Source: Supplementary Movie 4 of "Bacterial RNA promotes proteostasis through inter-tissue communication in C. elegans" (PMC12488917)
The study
The authors rear the nematode C. elegans on different strains of E. coli and ask how the bacterial diet affects development, brood size, lifespan, movement in old age and protein aggregation in body-wall muscle.

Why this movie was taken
It is one of four movies of wild-type worms of advanced age, one per diet: OP50 alone, HT115 alone, a 1:1 mixture, and (this one) a 1:10 mixture, meaning 10% OP50 and 90% HT115. The exact age in the movie is not given; the matching movement test used worms about 16-20 days old, kept at 20 °C on agar plates and gently touched with an eyebrow hair. Whether touching is filmed here is not stated. Single panel, transmitted light, no fluorescent marker. No clock or scale bar is visible in the frames shown, and frame interval and magnification are not stated. Many frames in the file are repeats (about 375 of 2985 are distinct), and the last usable frame shows no clear object. The paper does not name the other objects in the field.

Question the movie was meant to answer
Do wild-type worms of advanced age reared on the 1:10 mixture move, and if so, how?

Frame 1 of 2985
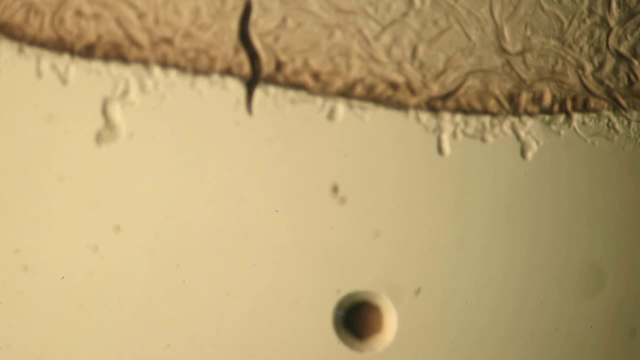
An adult C. elegans, probably the aged animal under study, lies across the edge of what looks like its bacterial lawn, most of its visible body on the food and one tapered end over nearly bare agar. The worm crawls by bending: motor neurons excite body-wall muscle on one side while inhibiting the opposite side, and the alternating contractions pass along the body as a wave that pushes against the agar surface. Muscle is also where the authors measure protein aggregation. In other work, ageing worms slow as motor-neuron output declines and sarcomeres deteriorate, so movement gives a combined readout of nerve and muscle. Here the question is whether worms reared on 10% OP50 and 90% HT115 still generate that wave in old age.

The body holds a shallow S-bend, a posture compatible with crawling, but a single frame cannot distinguish a moving worm from a resting or paralysed one. Its dark trunk probably reflects dense intestinal contents and storage granules in transmitted light. I cannot yet tell head from tail. Winding, overlapping grooves in the lawn are probably crawling tracks, which record earlier traffic but not who made them or when. The round object on the agar is unidentified.

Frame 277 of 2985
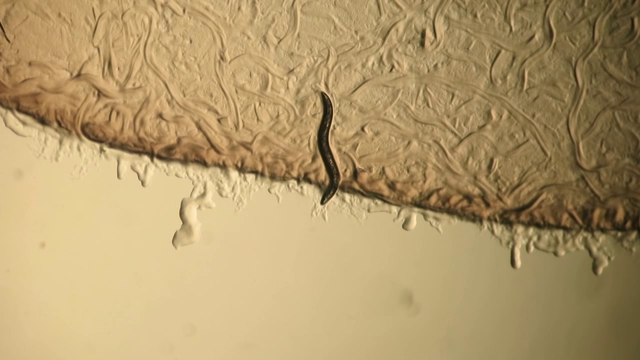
The worm is alive and moving, but slowly: it draws its projecting end back toward the lawn, so motor neurons and body-wall muscle can still produce a coordinated displacement on this diet. The plate or the field shifts during the interval, so I judge motion against the lawn rim and its fixed outgrowths. Against these, the end over the agar hardly moves at first, then retracts by roughly a tenth to a sixth of a body length, leaving a faint groove where its tip lay.

The end still outside the rim also bends more sharply to one side, while the opposite end edges slightly deeper into the food. This combination fits a slow wave sliding the animal along its own axis, though no complete wave cycle is visible. The whole body is now in view, but neither end shows a clear pharynx or tail spike, so this could be forward crawling or reversal. No touch is visible, so the movement may be spontaneous.

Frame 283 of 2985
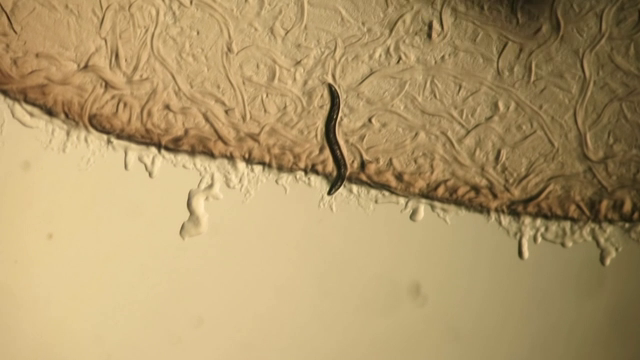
The worm shows no clear movement of its own over this short interval. It keeps the same shallow S-bend, and both ends hold their places against the lawn rim and its outgrowths, while plate and worm shift together across the field. With only six frames and many repeats in the file, this could be a brief pause or a slow wave sampled too briefly, so it does not weaken the earlier evidence that this animal can move. Its body-wall muscles are probably holding this posture, helped by the grip of the surface film.

A dark, out-of-focus shape has entered over the lawn, well away from the worm. It could be a touching tool held above the plate, but it cannot be identified and no contact is visible. If it does reach the worm, a prompt reversal or acceleration would suggest that touch receptor neurons, command interneurons and motor circuit still work together; so far there is no such response.

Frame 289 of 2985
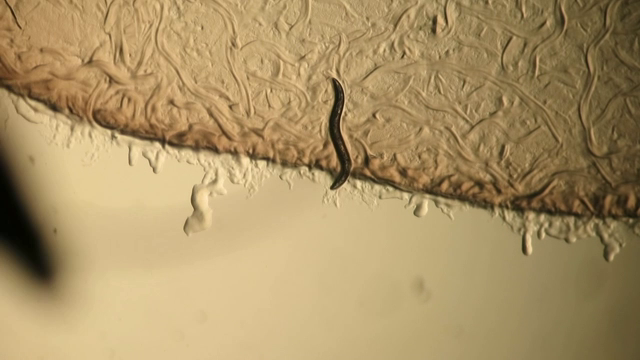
The worm stays still, holding its S-bend with one end just outside the lawn rim. Measured against the rim's outgrowths, both ends keep their places to within the measurement error, so no new bending wave has passed along the body. Without visible contact, this stillness says nothing about whether it can respond to touch.

A dark tapered tool now hangs over the bare agar, its tip sharpening slightly as if being lowered. A faint blurred band runs from it toward the worm's near end. This is probably an out-of-focus eyebrow hair, which makes the earlier dark shape more likely to have been part of the same tool. In other work, gentle touch opens mechanosensitive MEC-4 channels in touch receptor neurons, with anterior touch driving reversal and posterior touch forward movement. Whichever end lies at the rim, touching it should therefore send the worm deeper into the food, if sensory neurons, interneurons and muscle still work.

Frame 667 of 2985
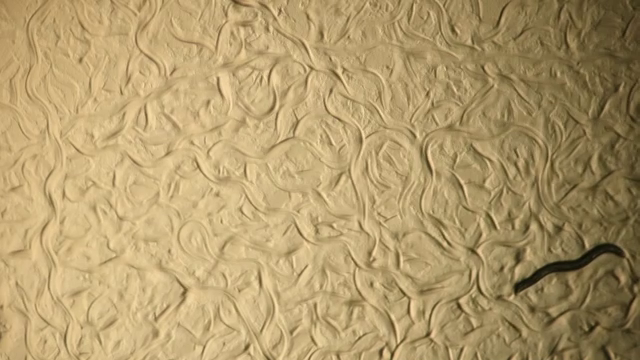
The first worm answers contact with sustained crawling, showing that an aged animal on this diet can still carry bending waves along its body. A fine hair, consistent with an eyebrow hair, comes down beside the end lying deeper in the food. The worm then slides away from it, lead end first, onto the bare agar. The trailing end follows about two-thirds of a body length along a fresh groove, while the leading end repeatedly changes its bend.

This is probably a touch-evoked escape, with touch receptor neurons acting through command interneurons on the motor circuit. A slight shift had already begun when the hair was close, so a spontaneous start remains possible. The hair reached the opposite end from the one I expected, hence travel outward rather than deeper. Head and tail remain unresolved.

The view then moves to another lawn region, where a shallowly bent worm lies among dense tracks. It is probably a second animal, and its mobility is still untested.

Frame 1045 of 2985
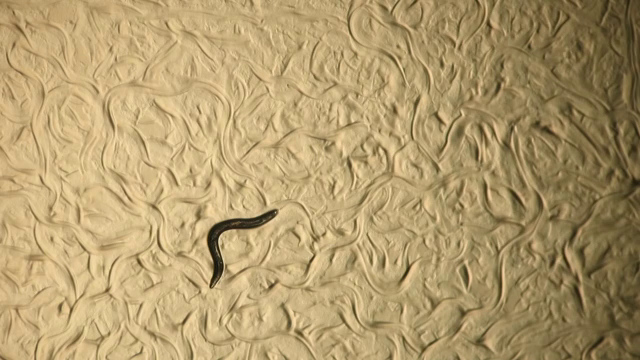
The second worm also moves, first in a short bout and then at a creep. It slides about a quarter of its body length along its own axis, slows sharply, but does not stop. Its leading end begins to hook sideways around the time the tool appears. A fine hair then comes down beside the opposite end, passing behind its tip and later across it, and the trailing end draws along its old path, leaving a faint curved groove. The bend that began near the leading end now lies near mid-body, yet it stays almost fixed on the lawn. This is what a bending wave does: contraction passes backward from the leading end while the body slides forward through it.

After the hair has gone the worm keeps this bend while both ends creep on by a further tenth to a sixth of a body length, and the leading end slowly starts a second bend to the other side. The advance away from the hair suggests a touch response, but the moment of contact is unclear and bending started earlier. The fading pace could reflect weaker drive, muscle ageing or a gentler stimulus. Head and tail remain uncertain, so this may be forward crawling or reversal.

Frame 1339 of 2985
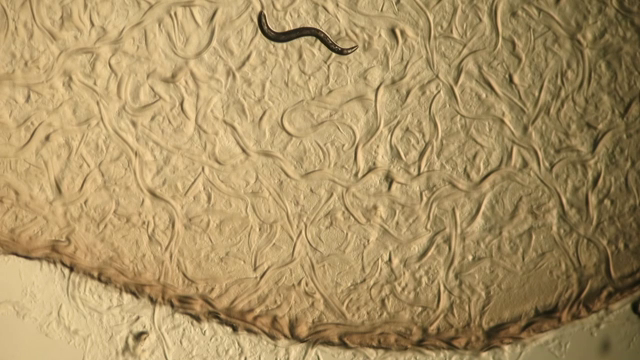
The third worm goes from near rest to crawling after the hair arrives, a probable touch response. On the way to it, the view passes a straighter worm and then the first worm again, so these are separate animals on one lawn. The first worm has slid back into the food by about a quarter of a body length since its crawl out, with no hair in view, so its motor circuit can drive travel in both directions along its own track.

The third worm holds a single deep bend, its leading tip extending only slightly, until the hair reaches toward its far end. Its tip then advances about a third of a body length away from the hair, curving first to one side and then back, while the first deep bend stays nearly fixed on the lawn and the body slides through it. The motor circuit is therefore adding fresh alternating bends at the leading end and passing them backward. Touch receptor neurons probably triggered this, but any contact lies outside the view, so a spontaneous start remains possible. The leading end is tapered with a paler tip, which does not settle head from tail.

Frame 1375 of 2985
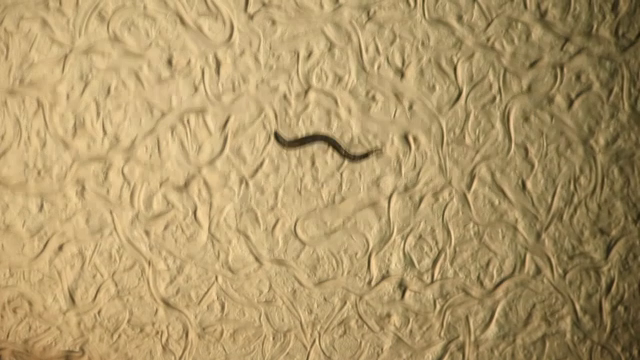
The third worm keeps creeping in the same direction, so its motor circuit is still sustaining a slow bending gait after the apparent stimulus. Relative to the grooves around it, the paler-tipped leading end gains about a tenth of a body length. The trailing end draws down its curved path, so its hook shortens. The bends between them stay nearly fixed on the lawn while the body slides through them, again showing contraction passing backward without much slipping. Most of the worm's apparent travel is movement of the field.

The whole worm comes into view with no hair near it, so this last creep needs no continuing contact. A brief touch can probably leave the command interneurons active for some time, though ordinary spontaneous crawling would look the same. The leading end adds no strong new bend, so the slow pace could reflect weak motor drive, ageing muscle or a fading response. Blur at the end makes the final tip position less certain.

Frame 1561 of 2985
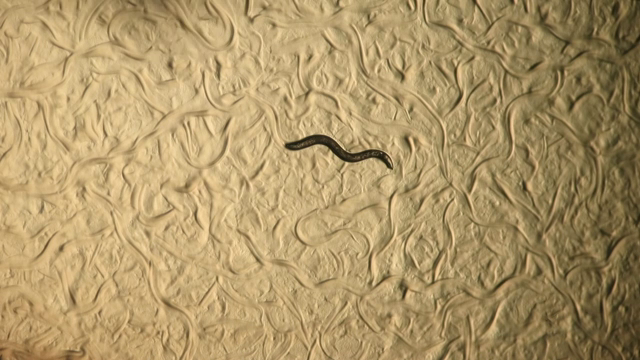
The third worm's crawl is fading into small movements of its leading end, so its motor circuit can still form new bends but is driving little travel. Against the fixed grooves, the trailing end gains only about a tenth of a body length, most of it early. The worm then almost stalls while its leading tip swings slightly from side to side, and at the end that tip hooks more sharply, leaving a new bend behind it. The two older bends stay nearly fixed on the lawn, so the body still follows its own path with little slip.

In sharper focus, the leading tip is pale ahead of the dark trunk, which fits a pharynx in front of the intestine. Its swings while the trunk is nearly still also suit a head, whose muscles are controlled more independently, so this is probably forward crawling. A faint shadow appears at the field edge, perhaps the tool returning, but too far away to show contact.

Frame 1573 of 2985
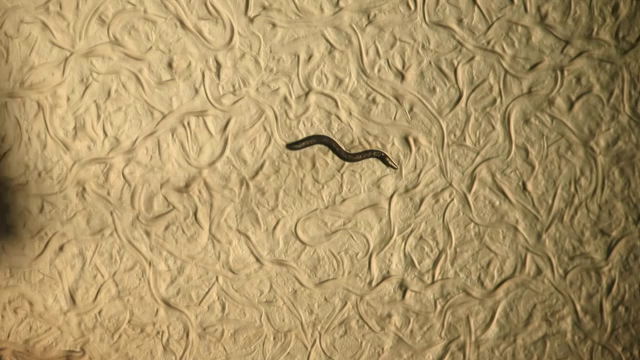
The third worm's trunk stays at rest while its leading end swings, so the circuit bending that end is active without driving a wave that carries the body forward. The tip loses the sharp hook seen before and straightens outward, shifting only about a twentieth of a body length. The trunk bends stay fixed on the lawn, and the trailing end gains no more than measurement error.

The tool returns: its dark, blurred end passes near the trailing end and then settles at the field edge, the same position from which the hair was lowered toward the first worm. It is out of focus, probably held above the agar, and the trailing end is not visibly pushed or dented, so I cannot count this as a touch. The tip was already swinging before the tool appeared, so its straightening is probably spontaneous searching rather than an escape. The lack of crawling therefore does not show failing touch neurons or muscle. The independent swing again favours this end as the head, though a bending tail is not excluded.

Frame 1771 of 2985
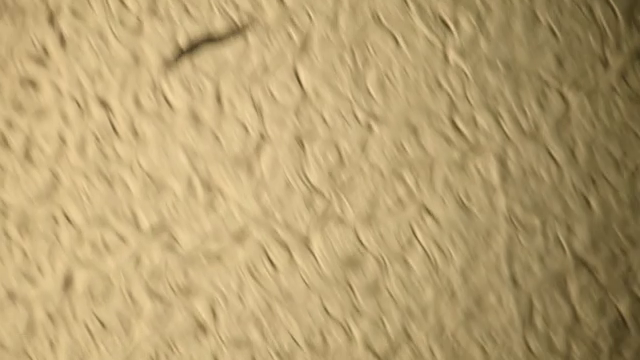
The third worm resumes crawling after the hair reaches it, so touch can probably still restart its motor circuit when spontaneous drive has faded. The hair, now sharply focused at the agar surface, crosses the trailing end while the trunk is nearly at rest. After it withdraws, the worm creeps away at a slow, fairly even pace, its trailing end gaining roughly a quarter of a body length. The leading end first turns sharply to one side, then swings back, adding a new bend as the body follows its own curved path.

This is the second time this animal has crawled after the hair's arrival, which makes coincidence less likely. If the paler leading end is the head, posterior touch neurons (PLM) probably excited the PVC and AVB command interneurons and their forward motor neurons; none is visible here. The leading tip was already moving, so some spontaneous drive may contribute.

The view then sweeps away; the blurred worm-like shape, possibly another animal, gives no evidence of movement.

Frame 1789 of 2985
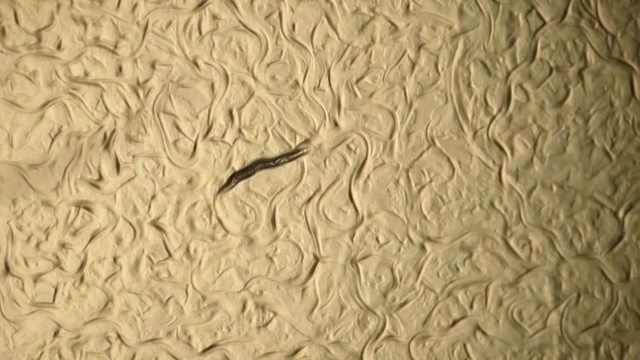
A worm, probably a fourth animal, is resting as the view settles: its body keeps one shape, and both ends hold their places against the neighbouring grooves to within measurement error. The blurred shape in my last note is therefore confirmed as a worm. The lawn grooves around it match those around the straighter worm passed before the third one, and it lies in almost the same place, so it has probably rested for hundreds of frames rather than just now.

It is straighter than the third worm, with only shallow bends, so its body-wall muscles are probably contracting almost equally on the two sides. Low motor drive would give this posture, but so would a long pause or muscle decline. No hair is visible near the animal, so its touch response is still untested. A thin curved groove meets one tip, perhaps its own earlier path, although dense crossing tracks make a chance overlap possible. The opposite end is paler inside than the dark trunk, which may mean less intestine there, but I cannot assign head and tail.

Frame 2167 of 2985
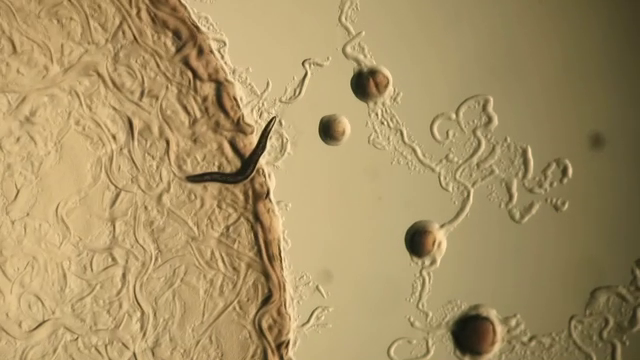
The fourth worm gives only a small response to touch, so it never starts sustained crawling. The hair comes down first on its paler half and visibly dents the body there, one of the few clear contacts so far. Within a few frames the whole worm has shifted along its axis by about a twentieth of a body length, paler end drawing in and darker end moving out, away from the touch. That is the direction touch neurons would normally command, though the hair's push could account for it.

The hair then presses repeatedly on the darker end, whose tip is turned sideways during these contacts; dragging explains this as well as muscle does. The worm makes no return movement and holds the new shape after the hair leaves. In other work, touch responses at both ends weaken with age [PMC4947587]; weak sensing, low motor drive and ageing muscle all remain possible here.

The view then moves to a worm folded deeply at mid-body across a lawn rim unlike any near the earlier worms, so probably a fifth animal. Its mobility here is untested. Winding trails beyond the rim are probably bacteria carried out by crawling worms; the round bodies remain unidentified.

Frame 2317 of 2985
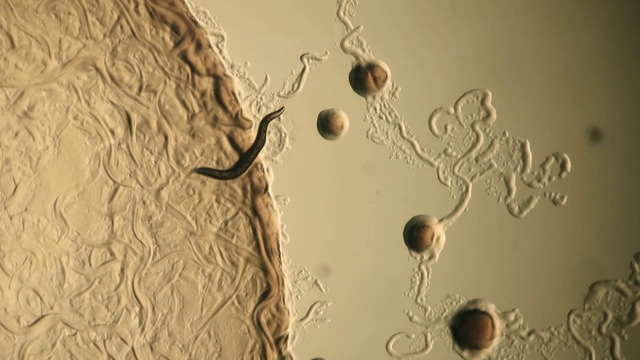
This worm, probably the fifth animal, changes from holding a fold to slow crawling only after repeated touches, so its nerves and muscles can still turn contact into movement. The hair first comes into sharp focus at the tip lying in the food, and the worm barely responds. It then presses at the mid-body bend, and again the fold holds at first. As the hair lifts back past the inner tip, both ends slip a few percent of a body length toward the food, a brief retreat or a drag by the hair. Once the hair has gone, the end over the agar hooks sideways, the fold opens, and both ends shift about a tenth of a body length outward across the rim.

Nearly all of this travel comes after the hair has left, so the worm is not being pushed. The new hook at the leading end and relaxation of the older bend suggest that motor neurons are starting an alternating wave, though no full cycle is visible. In other work, anterior and posterior touch-neuron fields meet near mid-body, so contact there does not predict direction; with head and tail unresolved, this could be forward crawling or reversal. The delayed start could reflect weak touch sensing, low motor drive or ageing muscle.

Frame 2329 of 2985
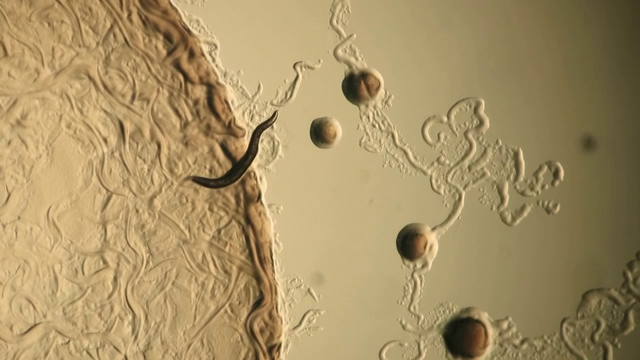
The fifth worm goes on moving slowly with no hair in view, so its motor circuit is still active after the probable touch. The leading end over the agar undoes its sideways hook: measured against the nearby round body, the tip swings steadily back by about 3% of a body length until it points more nearly in line with the body. The trailing end in the lawn draws in by a similar amount, close to measurement error, while the broad bend at the rim stays almost in place.

Muscle on the inside of the hook is probably relaxing as the opposite side contracts, the alternation that begins the next bend of a crawling wave. The tip has not yet bent past straight, so passive unbending remains possible. A free-swinging leading end would suit a head searching the agar, but I still cannot tell head from tail. The slow pace fits weak drive or ageing muscle, though so short a sample cannot separate them.

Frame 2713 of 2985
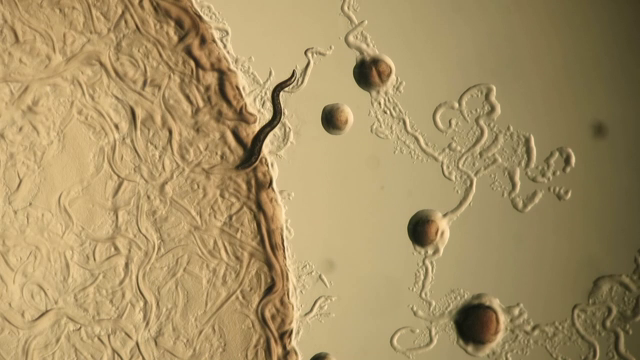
The fifth worm now crawls in earnest, its motor circuit passing alternating bends down the body with no hair in view. Measured against the nearby round body, the leading tip gains about a quarter of a body length over the agar, and the trailing end slides a little further, out of the lawn to its rim. The leading end hooks to one side, then the other, then swings back. Those bends stay nearly fixed on the agar while the body slides through them, leaving several alternating curves where there was one broad bend.

This active alternation makes the passive unbending I considered earlier unlikely: muscle on opposite sides is contracting in turn. Most of the trailing end's gain comes early, followed by a near-stall with small tip swings and a slower advance, so drive is probably intermittent, although repeated images blur the timing. The repeated free swings suggest a head and forward crawling, but no anatomy confirms it. Touch may have started this bout; spontaneous drive could also sustain it.

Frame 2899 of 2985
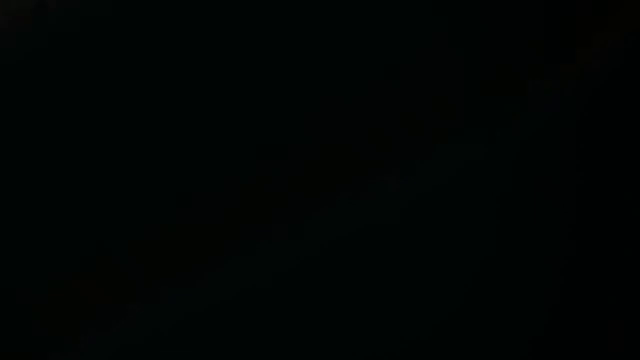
The closing sweep passes back over earlier worms and shows which of them travelled while out of view. The first worm has come out again by about a quarter to a third of a body length since it was last seen partly withdrawn, and only its trailing tip now touches the lawn rim. The second worm has moved on by about one body length along its own axis. Their nerves and muscles can therefore drive travel with no hair in view, although an unfilmed touch cannot be excluded. The fourth worm lies within a few percent of a body length of where it was left, holding nearly the same shape, so its small response to touch led to no later crawling. The third worm is not seen on this pass. The view then goes dark, which says nothing about the animals.

The passing scene also helps with the round bodies. A larger one has a thick dark rim and a grooved surface like the main lawn, and a halo of winding trails surrounds it. These are probably bacterial colonies, grown from cells that crawling worms carried off the food, although contaminating microbes are possible.

Taken together, four of five probably separate worms crawled, slowly and in bouts; one barely moved. At least some aged worms on this mixture keep working motor circuits and body-wall muscle, but these few chosen animals cannot show how common that is, or whether the diet causes it.

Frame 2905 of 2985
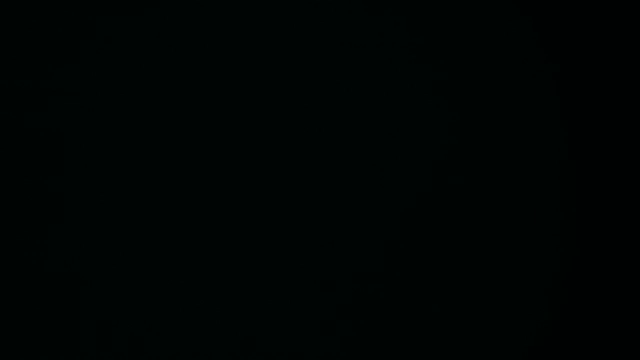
No worm, lawn or hair can be made out over this interval, so the movie gives no further evidence about the animals' movement. Even strongly brightened, the field holds only a faint, smooth glow with a curved boundary, probably residual light at the edge of the optical field, and nothing with the shape or bending of a worm. Something has cut off the light, so the missing movement does not mean that the worms became still.

The earlier conclusion therefore stands: some aged worms on this mixture can still bend and crawl slowly, often after a probable touch and sometimes with no hair in view, while one stays almost where it was. How long such bouts last, and how this compares with the other diets, cannot be judged here.

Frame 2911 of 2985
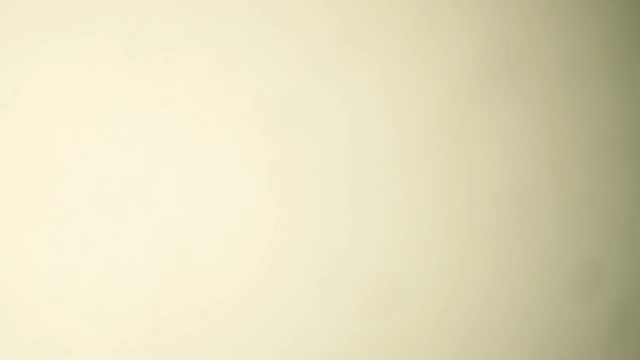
No worm, lawn or hair can be recognised in this interval, so the animals' nerves and muscles give no new evidence here. Light has returned to an almost featureless field, so the darkness was a temporary interruption. Something probably blocked the light briefly, perhaps the plate rim or a hand as the plate was moved, although a cut in the recording is also possible.

Even the lawn's grooves and colonies are missing, so the plate has probably been taken away or lies far out of focus. The few faint, diffuse shadows have no body outline and show no bending, so I do not count them as animals. The worms' disappearance from view tells us nothing about whether their motor drive continued, and the tally of four crawling worms out of probably five stands.

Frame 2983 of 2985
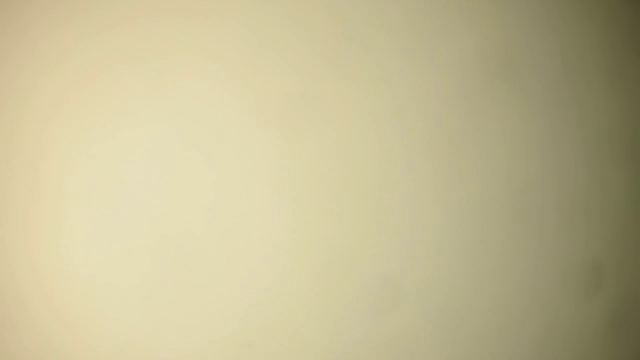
No worm, lawn or hair comes into view before the movie ends, so the animals' nerves and muscles give no further evidence. The field only dims late in the interval. The faint shadows keep their places and shapes throughout, which supports my decision not to count them as worms; they are probably marks in the optics, though a motionless, far out-of-focus object on the plate cannot be excluded.

The answer to the movie's question therefore rests on the earlier frames: some aged worms on the 1:10 mixture do move, by slow, intermittent crawling in which bends stay nearly fixed on the surface while the body slides through them. Restarts after the hair's arrival suggest that touch can still drive the motor circuit and body-wall muscle. The first two worms also changed place between visits with no hair in view, so some drive probably arises without touch. The fourth worm, by contrast, barely moved even when clearly touched. Whether ageing nerve, ageing muscle or ordinary resting sets the slow pace remains unresolved.

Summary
C. elegans crawls when motor neurons contract body-wall muscle alternately on opposite sides and pass each bend along the body; touch receptor neurons can start or redirect this wave. No clock is shown, so times are frame numbers. The first worm retracted slightly by frame 277, paused, then crawled off its lawn after a hair arrived (289–667); it had slid partly back by about 1100 and come out again by about 2820. A second slid about a quarter of a body length, then crept (667–1045), and lay about one body length further on at about 2840. A third began crawling after the hair arrived (by 1339), faded to swings of its leading end (1375–1573), and crawled again after the hair returned (by 1771). A fourth, dented by the hair, shifted about a twentieth of a body length and went no further (1789–2167; same place at about 2860). A probable fifth opened a fold after repeated touches, mostly once the hair had gone (2167–2317), then made alternating bends (2329–2713). In crawling worms, bends stayed nearly fixed on the surface while the body slid through them. After about 2900 no worm is visible.

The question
The movie answers partly. Some worms of advanced age reared on the 1:10 mixture do move: four of probably five crawled, slowly and in bouts, by bending waves with little slip. Frames 289–667, 1045–1339, 1573–1771 and 2167–2713 show this best; 667–1045 shows a shorter bout. Crawling usually followed the hair's arrival, so touch probably evoked much of it, but some movement began earlier, and two worms changed place between visits with no hair in view. Frames 1789–2167 show the weak exception. The movie cannot give exact age, speed, forward versus backward gait, the proportion of mobile worms, or any effect of diet.

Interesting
1. The third worm's leading end swung while its trunk rested (1375–1573). If this end is the head, its circuit may outlast trunk drive with age, or this may be ordinary searching. Confidence is moderate in the swings, low in decline. Test: calcium imaging of head and trunk motor neurons and muscle across ages.

2. The fourth worm, visibly dented by the hair, shifted slightly away from that first contact but did not crawl, and lay in almost the same place from about 1060 to 2860. Touch sensing, motor drive or muscle may be failing, or the hair may simply have pushed it. Confidence is high in its near-immobility, low in the cause. Test: repeat calibrated touches, then optogenetically activate touch neurons, motor neurons and muscle separately.

3. Probable bacterial colonies lie along winding trails outside a lawn (2167–2760). Worms may carry live bacteria off the food, and strains that spread or grow unequally could shift the 1:10 ratio. Confidence is moderate in carriage, low in a shift; contamination is possible. Test: genotype colonies and measure strain ratios over time, with and without worms.

